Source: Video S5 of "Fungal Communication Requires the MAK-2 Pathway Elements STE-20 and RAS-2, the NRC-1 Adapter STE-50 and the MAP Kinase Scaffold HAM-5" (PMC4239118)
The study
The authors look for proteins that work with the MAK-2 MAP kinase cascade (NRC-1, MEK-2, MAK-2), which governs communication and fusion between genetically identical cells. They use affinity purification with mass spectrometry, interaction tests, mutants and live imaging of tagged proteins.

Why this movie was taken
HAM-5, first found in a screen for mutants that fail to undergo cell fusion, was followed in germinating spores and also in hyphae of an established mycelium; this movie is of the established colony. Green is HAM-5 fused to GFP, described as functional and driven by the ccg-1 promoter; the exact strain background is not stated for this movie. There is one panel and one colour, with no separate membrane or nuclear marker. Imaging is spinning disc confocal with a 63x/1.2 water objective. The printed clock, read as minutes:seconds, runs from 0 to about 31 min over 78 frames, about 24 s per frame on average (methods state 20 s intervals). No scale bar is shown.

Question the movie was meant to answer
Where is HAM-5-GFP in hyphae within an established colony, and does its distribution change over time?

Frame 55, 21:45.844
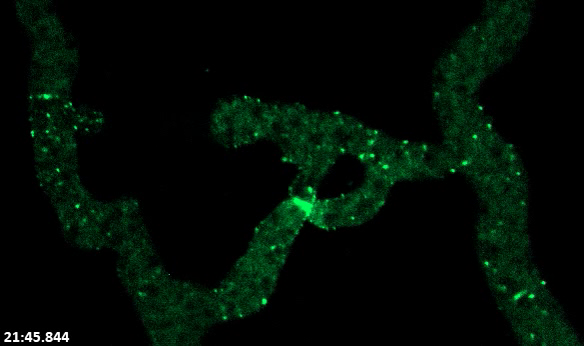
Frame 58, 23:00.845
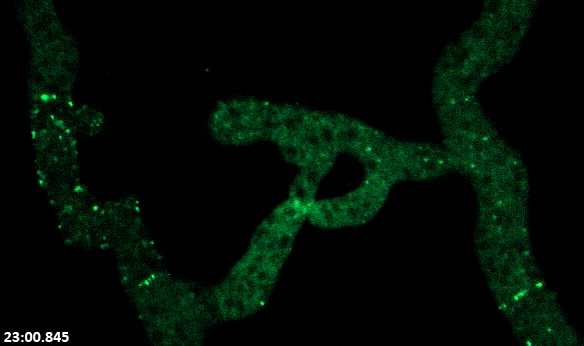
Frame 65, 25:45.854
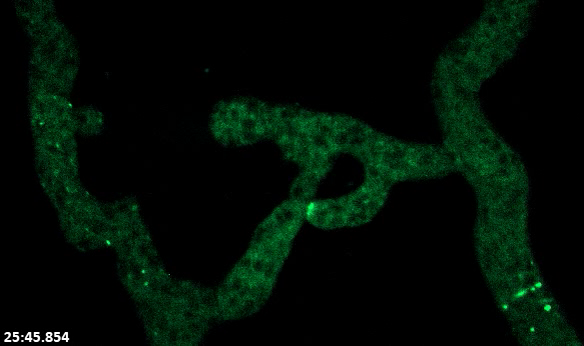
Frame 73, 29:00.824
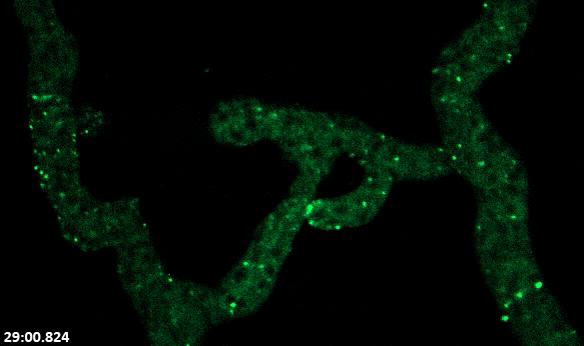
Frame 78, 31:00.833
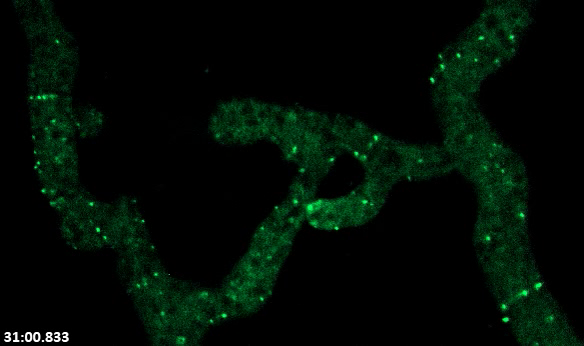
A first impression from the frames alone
The parent hypha keeps its seven-minute HAM-5 rhythm after its fusing branch drops out. Seen: HAM-5 loads the upper probable septum and nearby puncta at about 0:00-1:45, 7:45-9:00, 14:30-15:45, 21:45-23:00 and 28:30-31:00. The fusing branch loses its last strong turn by 23:00 and then assembles only weakly. The parent has no visible partner, yet its last two turns arrive on time, and the junction compartment between it and the branch often stays diffuse. Inference: the parent may hold its own MAK-2/HAM-5 oscillator that is only loosely entrained by the tip, so the clock need not sit at the fusion site. A partner outside the field could also pace it.

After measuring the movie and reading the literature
Fungal rhythm persists behind a fusing branch
In one Neurospora hypha, a compartment behind a fusing side branch went on assembling and dispersing its signalling scaffold about every seven minutes for the two turns filmed after the branch had become almost silent.

The decisive tests are missing: nobody ablated the branch, blocked MAK-2 or imaged beyond this field, and there is one hypha in one movie. What follows is a confirmed observation with an open cause.

Neurospora hyphae about to fuse take turns: the scaffold HAM-5 gathers into puncta in one partner, disperses, then gathers in the other. The first reader noticed that the hypha behind one fusing branch keeps time after the branch falls quiet.

The pixels support that. Septa divide the lower partner into a parent compartment, a junction and the branch. The parent makes five turns with half-rise intervals of 6.85, 7.15 and 7.05 min, each drawing 30-43% out of its diffuse cytoplasm. The branch makes three strong turns and then drops about tenfold, already by 20-22 min, earlier than described. Two of two later parent turns arrive on time, though the last reaches only 0.52-0.64 of the best earlier one. In turn 4 the branch runs 1.45 min ahead and the parent does not follow. In one turn, at 15-17 min, both are full of puncta while the junction between them is nearly diffuse. Pooled over turns, puncta appear first at the parent's far, upper-septum end and 1.12 [0.76,1.53] min later near the branch.

So the parent in this hypha is probably not timed by its fusing branch. That is narrower than having its own clock. Its side bud faces a partner arm about 18 um away, with which it alternated until 19.5 min, and an unseen partner is possible; the direction of loading fits either. Only one turn begins after the contact plug dissolves at 21:45-23:15. The branch weakened before that, so fusion, itself inferred, cannot be the full cause. The branch's faint turns remain, and after 24 min the partner's weak activity is in phase with the parent, as a joined network would be. Of nine compartments, only the parent keeps a strong, regular rhythm; six lose most of theirs, so no general rule follows.

The source paper shows this field to 17:15 and proposes that signals may start at septa, without timing compartments. The companion study already reports cycling in adjoining compartments, septal limits and 30 minutes of shared cycling after merger. Autonomous rhythms are in print for EOP-1 in germlings and for lone Arthrobotrys hyphae. What is left is the arrangement: persistence behind a damped branch, and loading that starts away from it. The other HAM-5 movies are germlings and cannot test it.

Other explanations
1. Another partner paces the parent (about 30%). For: loading starts at the upper-septum/bud end in the pooled test; the bud carries distal puncta in many frames and points at the blunt end of partner arm E, which alternated with B until 19.5 min (r -0.60). Against: the gap is about 105 px, roughly 18 um by the Fig 4A bar, no growth toward it is evident, and E is nearly quiet at 22-28 min before B's last turn. A partner outside field or focal plane is not excluded.
2. The fusing branch still paces the parent through faint turns (about 10%). For: D half-rises at 20.3 and 28.15 precede B. Against: tenfold smaller, D intervals 5.45 then 7.8 against B's 7.15 and 7.05, and the direction inside B runs the other way.
3. Ringing: a formerly entrained compartment coasts for one or two turns (about 20%, overlaps the best reading). For: the last turn is weaker. The movie is too short to reject it.
4. Coupling through septal pores by something not visible as puncta, or a path below the field edge from C: compatible, untestable.
5. Artefact (under 3%): rejected by checks and by cytoplasmic depletion in step with puncta.

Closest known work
PMC4238974 (nearest; passages opened; its figures and movies not viewed): HAM-5-GFP puncta oscillate in adjoining compartments; after membrane merger both hyphae co-oscillate for about 30 min; coordinated cycling over six compartments, with different or no oscillation beyond septa. Same: compartment cycling, septal limits, persistence after fusion. Left as new: a parent compartment persisting at 0.5-0.6 of best strength while its own fusing branch falls to 0.12-0.18, one turn with a near-silent compartment between two active ones, and loading that starts away from the branch.
PMC13075794 (opened): EOP-1 oscillates autonomously in lone N. crassa germlings and in phase after fusion; other fusion factors not seen to do so. Different protein and cell type.
PMC10522335 (opened): lone Arthrobotrys flagrans hyphae oscillate at the tip (SofT, MakB), then entrain to antiphase. Different species; tips, not subapical compartments.
PMC6455062 (opened): review, tip oscillations.

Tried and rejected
Drift, duplicated frames, bleaching, saturation, background noise and threshold choice as causes. A wave from the fusing tip up the parent: the pooled test runs the other way; single turns alone mostly had intervals touching zero. Brightness equality of branch and partner as proof of fusion: brightness itself cycles, so undecided. Germling movies as replicates: wrong anatomy. Correction to my first version: the bud-to-arm gap is about 18 um, not 10 um, after re-reading the scale bar at higher zoom.

